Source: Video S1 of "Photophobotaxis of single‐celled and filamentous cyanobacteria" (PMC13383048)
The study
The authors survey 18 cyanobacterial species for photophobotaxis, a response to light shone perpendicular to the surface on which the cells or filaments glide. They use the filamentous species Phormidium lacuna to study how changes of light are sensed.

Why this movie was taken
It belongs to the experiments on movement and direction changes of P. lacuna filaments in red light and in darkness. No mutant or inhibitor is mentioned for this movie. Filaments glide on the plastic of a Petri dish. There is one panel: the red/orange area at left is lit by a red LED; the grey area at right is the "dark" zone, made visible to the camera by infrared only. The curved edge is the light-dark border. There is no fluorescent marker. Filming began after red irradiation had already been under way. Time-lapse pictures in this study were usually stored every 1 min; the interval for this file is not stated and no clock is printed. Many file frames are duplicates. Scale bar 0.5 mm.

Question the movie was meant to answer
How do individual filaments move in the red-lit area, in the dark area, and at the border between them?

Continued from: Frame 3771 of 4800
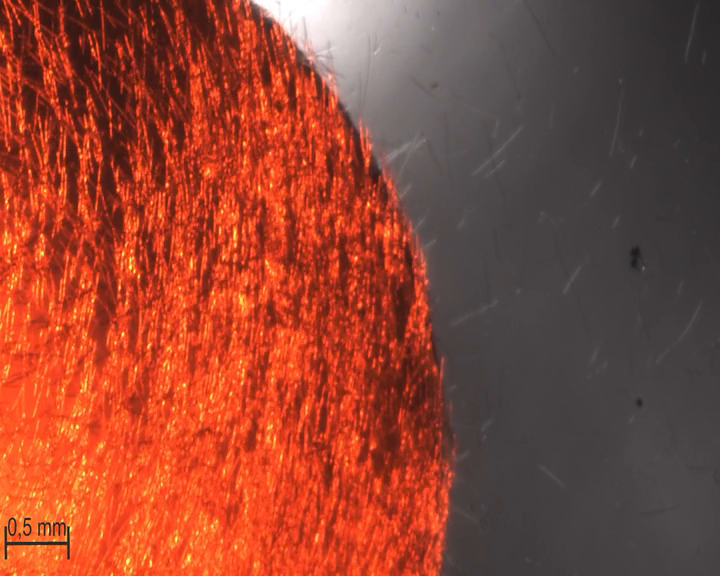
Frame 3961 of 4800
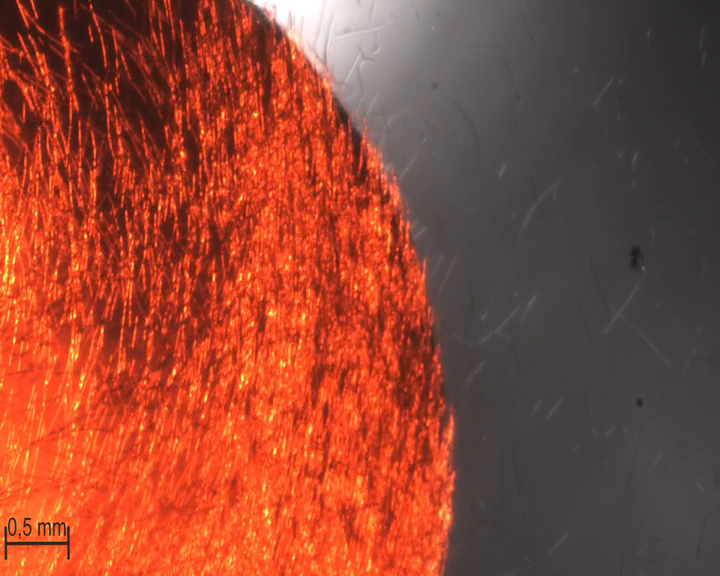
Entry and overshoot now occur side by side at the middle border. From about frame 3777 a lit filament pushes out until nearly half a millimetre lies in the dark, holds near 3809, then withdraws by about 3833. Beside it, a fainter filament arrives from the dark, touches the margin near 3801 and shortens steadily into the light. At their nearest the two look alike; only their sequence separates a filament turning back from one coming in. Inward crossings continue with no sustained exit near the margin.

Inside, the crowd is shifting toward the border as the upper and middle interior open up. The band behind the upper, middle and lower margin thickens, and the dark patch beside the middle-lower edge largely refills. This repeats the earlier sequence in which the interior filled first and the margin later. The dark background left in the upper interior suggests that many filaments really have moved on, though turning out of the scattering angle could contribute.

Fresh slanted threads appear outside the middle border, two long threads cross at steep angles, and a loose group of straight and bent threads has gathered again beyond the upper border.

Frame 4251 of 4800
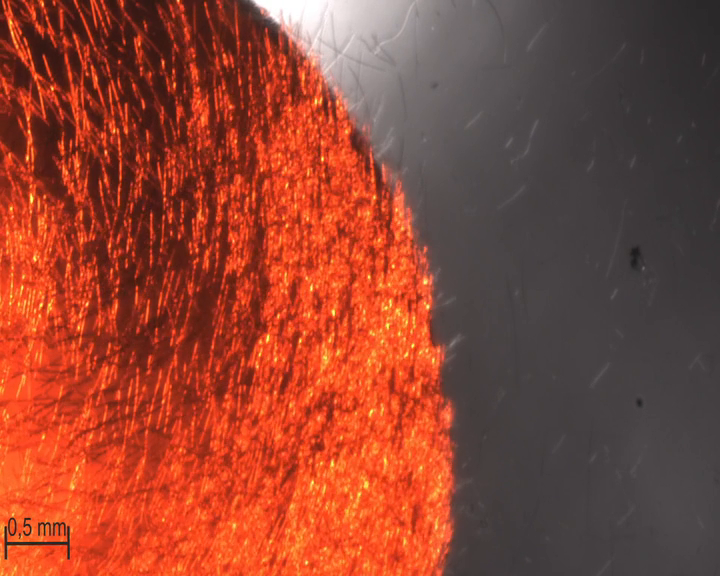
The lit crowd is sorting into two regions: filaments pack into a dense band behind the border while the interior loosens farther in. As in the earlier round, crowding that first filled the interior has reached the margin, this time along more of its length. A dark patch opens in the mid-interior, then lengthwise threads partly refill it, so gliding continues there. Filaments entering from the dark or reversing repeatedly near the margin could concentrate at the edge. Oscillatoria lutea forms a dense, edge-aligned ring in a lit disk, and modelling attributes it to reversals combined with filament contacts (PMC11499643). Lower in the interior, more crosswise silhouettes appear, so part of the dimming there may be orientation.

In the dark, filaments still enter more often than they leave; one covers about 2.4 mm before reaching the lower-middle border. As the edge becomes crowded, overshoots grow more frequent: several short threads at the middle margin push out and withdraw, including one at about frames 4121–4153. The short lengths at the edge are therefore a mixture of entering tails and returning fronts. Bent and straight threads still turn over beyond the upper border.

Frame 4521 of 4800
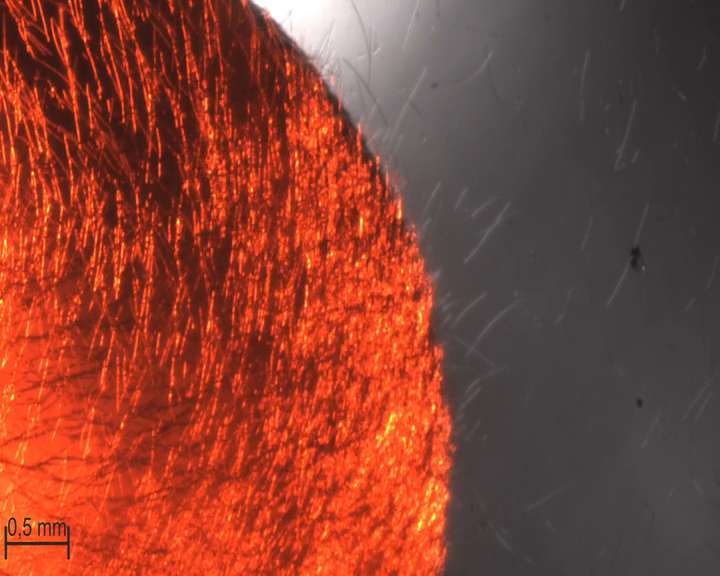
The border now leaks noticeably while filaments are still arriving. One slanted thread glides from well outside the upper border to just beside its middle, covering over 1 mm with no evident reversal. Others go the opposite way: near frame 4449 a filament emerges at the middle margin, curving as it comes, and by about 4489 its whole half-millimetre length is in the dark; at the upper border a longer one has pushed far out by 4521. Several neighbours overshoot and return. Slanted threads gathered outside the margin are therefore a mixture of arrivals, overshoots and escapes, and inward crossings only modestly exceed outward ones.

Inside, the packed band behind the upper and middle border loosens into lengthwise rows, while the brightest crowding shifts toward the lower margin. More outward pushes just after the edge was most crowded suggest that crowding, or simply more filaments beside the edge, feeds the leak; this is a guess. Crosswise silhouettes persist lower down, where brightness still underestimates filament number.

A few dark-zone threads lie across the prevailing slant, so not all share one path.

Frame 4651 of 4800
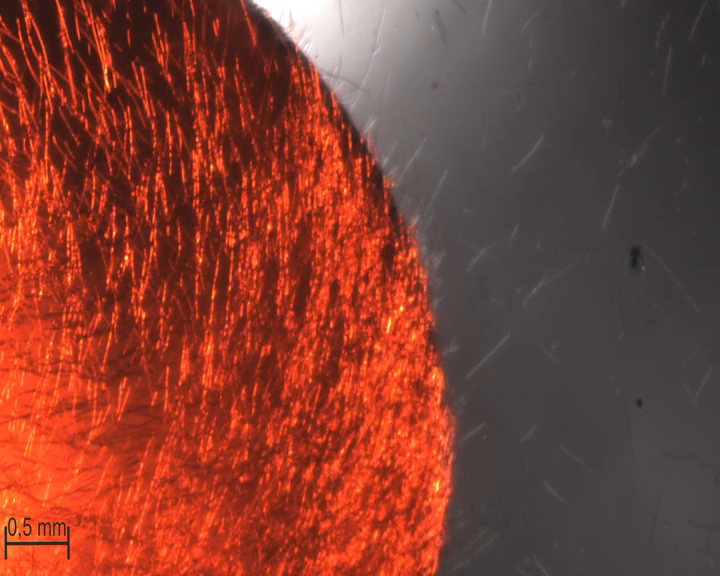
Filaments cross the border both ways in nearly equal numbers. At the upper margin, the long thread that was pushing out leaves the light completely, glides about 1 mm away and passes out of view by frame 4617 without reversing in time. Lower down, a long slanted thread continues to the middle margin and slides in, the end of a run of more than 2 mm. Several short slanted threads between them push out and withdraw, so the clearing of the group outside the middle border reflects entries, returns and one or more losses, not entry alone.

Several dark-zone threads lie across the prevailing slant, including a long one far from the border and shorter ones lower down. Some filaments are thus gliding on quite different headings.

Inside, filaments open a wide gap in the mid-interior early on, then lengthwise neighbours refill much of it while smaller gaps open elsewhere. The crowding at the lower margin soon dims and loosens into streaks; some threads may have turned out of the scattering angle. Despite the leak the lit side remains by far the denser one, so retention is a matter of odds rather than a closed edge.

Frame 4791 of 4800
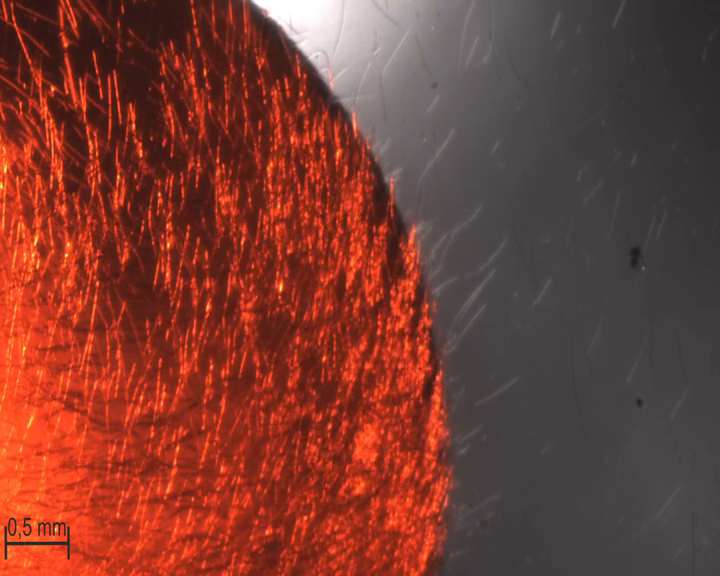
A group of filaments is coming out of the light. Beside the middle-lower margin almost nothing projects at frame 4745; short lengths appear by 4753–4761, then lengthen outward through 4785 until several slanted threads, some about half a millimetre long, lie almost side by side in the dark. Their far ends advance away from the border while their near ends start at it, the opposite of arrival. Whether they will reverse, as many overshooting filaments did, or keep going is not shown. Farther up, shorter threads push out and draw back, and other dark-zone filaments still glide in.

Inside, filaments keep opening and refilling gaps along their shared axis. The packed band loosens overall, and narrow dark patches open just inside the middle margin, while a bright cluster forms nearer the lower border. Crosswise silhouettes persist below, so brightness still undercounts filaments there.

Across the movie, filaments glide in both zones and make long runs in darkness. Far more enter the light than leave it for good, and many that leave turn back after part or all of their length is in the dark. Step-down reversal explains this retention best, but it is delayed and leaky.

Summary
*Phormidium lacuna* filaments are flexible chains of cells that glide lengthwise, and here they do so in both zones. Other work shows that this needs type IV pili (PMC8794177). In darkness gliding probably runs on respiration. With no clock, times are file frames only.

At frame 1 filaments already crowd the red-lit area and are sparse outside. A zone of crowding then passes through the lit area twice. It peaks in the middle interior near 981, the lower interior near 1371 and the lower border near 1740, fades by 2361–2961, and repeats near 3690, 3910 and 4360. Throughout, gaps open and refill, so filaments do not park in light.

The border is a leaky one-way trap. At a line about 0.24 mm outside it, tracked filaments cross inward 207 times and outward 34 times. Those entering keep going; many of those leaving reverse. Exits become commoner late (4251–4791).

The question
The movie answers most of it. In the dark, filaments glide along straight or gently curved paths, often for more than 2 mm, at about 0.07 mm per eight file frames. Slanted threads move toward the light more often than away. Some reverse far from the edge (41, 1593).

In red light, filaments keep gliding, mostly along a shared axis, but crowding prevents following individuals and lamp scattering exaggerates alignment.

At the border, three outcomes can be followed. Arriving filaments slide in (1065–1121, 3401–3465, 3641–3721). Lit filaments push out as much as about half a millimetre and withdraw without turning (697–753, 1681–1745, 2297–2393); one cleared the edge completely first. Others escape (297–409, 1089–1161, 2401–2465, 4505–4617). Step-down reversal is the best explanation for the returns, but no light measurement ties each reversal to the drop.

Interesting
First, the crowding travels from interior to margin, twice, about 2,600–3,000 frames apart. The sequence is clear. Net movement of filaments or a wave of turning into the scattering angle could cause it; two passes do not establish a rhythm. Infrared ring illumination over the whole lit spot would separate number from orientation.

Second, dark-zone filaments heading away from the light seem to reverse more readily than those heading toward it. Among longer threads over 0.6 mm from the border, tracking found 51 reversals from outward travel and 11 from inward, although outward gliding was only about a fifth of the path. Automated tracking can confuse neighbours, but sampled cases looked real. Stray light or memory of a recent drop might explain it. Tracking with stray light blocked would test this.

Third, reversal comes late and sometimes fails. *Oscillatoria lutea* reverses soon after a fraction of its body darkens (PMC11499643). Here most of a filament may leave first, and overshoots are frequent while and after the edge is crowded (1201–2520, after 4000). Slow signalling along the chain, spilled light or crowding could contribute; these are guesses. Tracking sparse filaments at sharp and blurred borders would separate them.

